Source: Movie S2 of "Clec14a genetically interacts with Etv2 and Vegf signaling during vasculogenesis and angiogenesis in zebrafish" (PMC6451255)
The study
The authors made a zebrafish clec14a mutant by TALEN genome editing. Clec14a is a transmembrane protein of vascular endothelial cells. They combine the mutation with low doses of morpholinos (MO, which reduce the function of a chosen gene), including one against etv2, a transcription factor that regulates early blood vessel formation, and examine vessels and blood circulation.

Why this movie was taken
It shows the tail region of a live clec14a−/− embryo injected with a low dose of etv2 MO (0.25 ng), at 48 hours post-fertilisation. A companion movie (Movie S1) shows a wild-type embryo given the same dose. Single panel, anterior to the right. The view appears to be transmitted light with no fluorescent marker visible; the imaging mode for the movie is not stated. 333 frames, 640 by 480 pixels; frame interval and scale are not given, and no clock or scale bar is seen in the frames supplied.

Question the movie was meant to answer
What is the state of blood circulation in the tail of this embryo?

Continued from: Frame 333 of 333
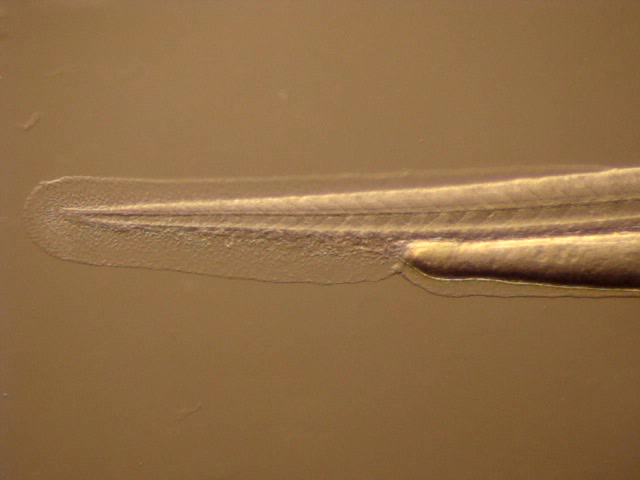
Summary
In a normal two-day zebrafish, the heart drives red cells tailward through the dorsal aorta, and the blood returns through the caudal vein and its plexus. Etv2 starts the endothelial programme that builds these vessels, and Clec14a acts in the endothelium. This embryo has no functional Clec14a, assuming the mutation is null, and slightly reduced Etv2.

Its circulation is cut short. Throughout the movie, cells move tailward under the notochord in the anterior trunk and return headward just above the yolk extension. The two streams meet about five somite lengths ahead of the anal opening. Behind that level, no directed movement appears in the axial strip or the plexus. The venous cells cover a somite length in roughly 12 to 17 frames. The trunk artery pulses about every 12 frames, and the whole tail shifts very slightly at the same rhythm, so the heart is beating. Somites, notochord and fin fold stay well formed. Real times are unknown because the frame interval is not given.

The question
Blood circulates in the trunk ahead of the anal opening but is not detectable in the tail. The movie answers this well. The wild-type companion given the same dose shows cells running far down the tail in the aorta, back through the plexus, and through intersegmental vessels, so such flow would have been visible here. Sparse, very fast cells or plasma without cells could still be missed. The movie cannot show whether the tail vessels are absent, closed or unconnected, and synergy between the two deficits also needs uninjected mutants and counts of siblings.

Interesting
First, the circuit ends at one level and blood returns by a short route. An early connection between aorta and vein, and probably an intersegmental vessel near the end of the loop that carries cells ventrally, would explain this. I am confident of the two opposite streams, less of the connections. An endothelial reporter with a tracer injected near the heart would show them, and time points before and after would tell delay from lasting failure.

Second, the heart beats and red cells exist, yet the tail stays empty. This makes a failing heart or missing blood poor explanations and points to the posterior vessels. The arterial pulse and body rhythm are clear; the vascular cause is inferred. In this embryo the artery's cells also seem slower than in the companion, but one animal of each kind cannot establish that.

Third, the bypassed tail keeps straight somites, an intact fin fold and persistent plexus grains. Oxygen diffusing through the skin probably sustains it. The grains could be stroma, endothelium, blood progenitors or stalled red cells, and a steady haemoglobin-like tint behind the anal opening could be trapped blood or refraction. Red cell, endothelial and stem cell reporters would identify them and show whether stem cells reach the niche without flow.

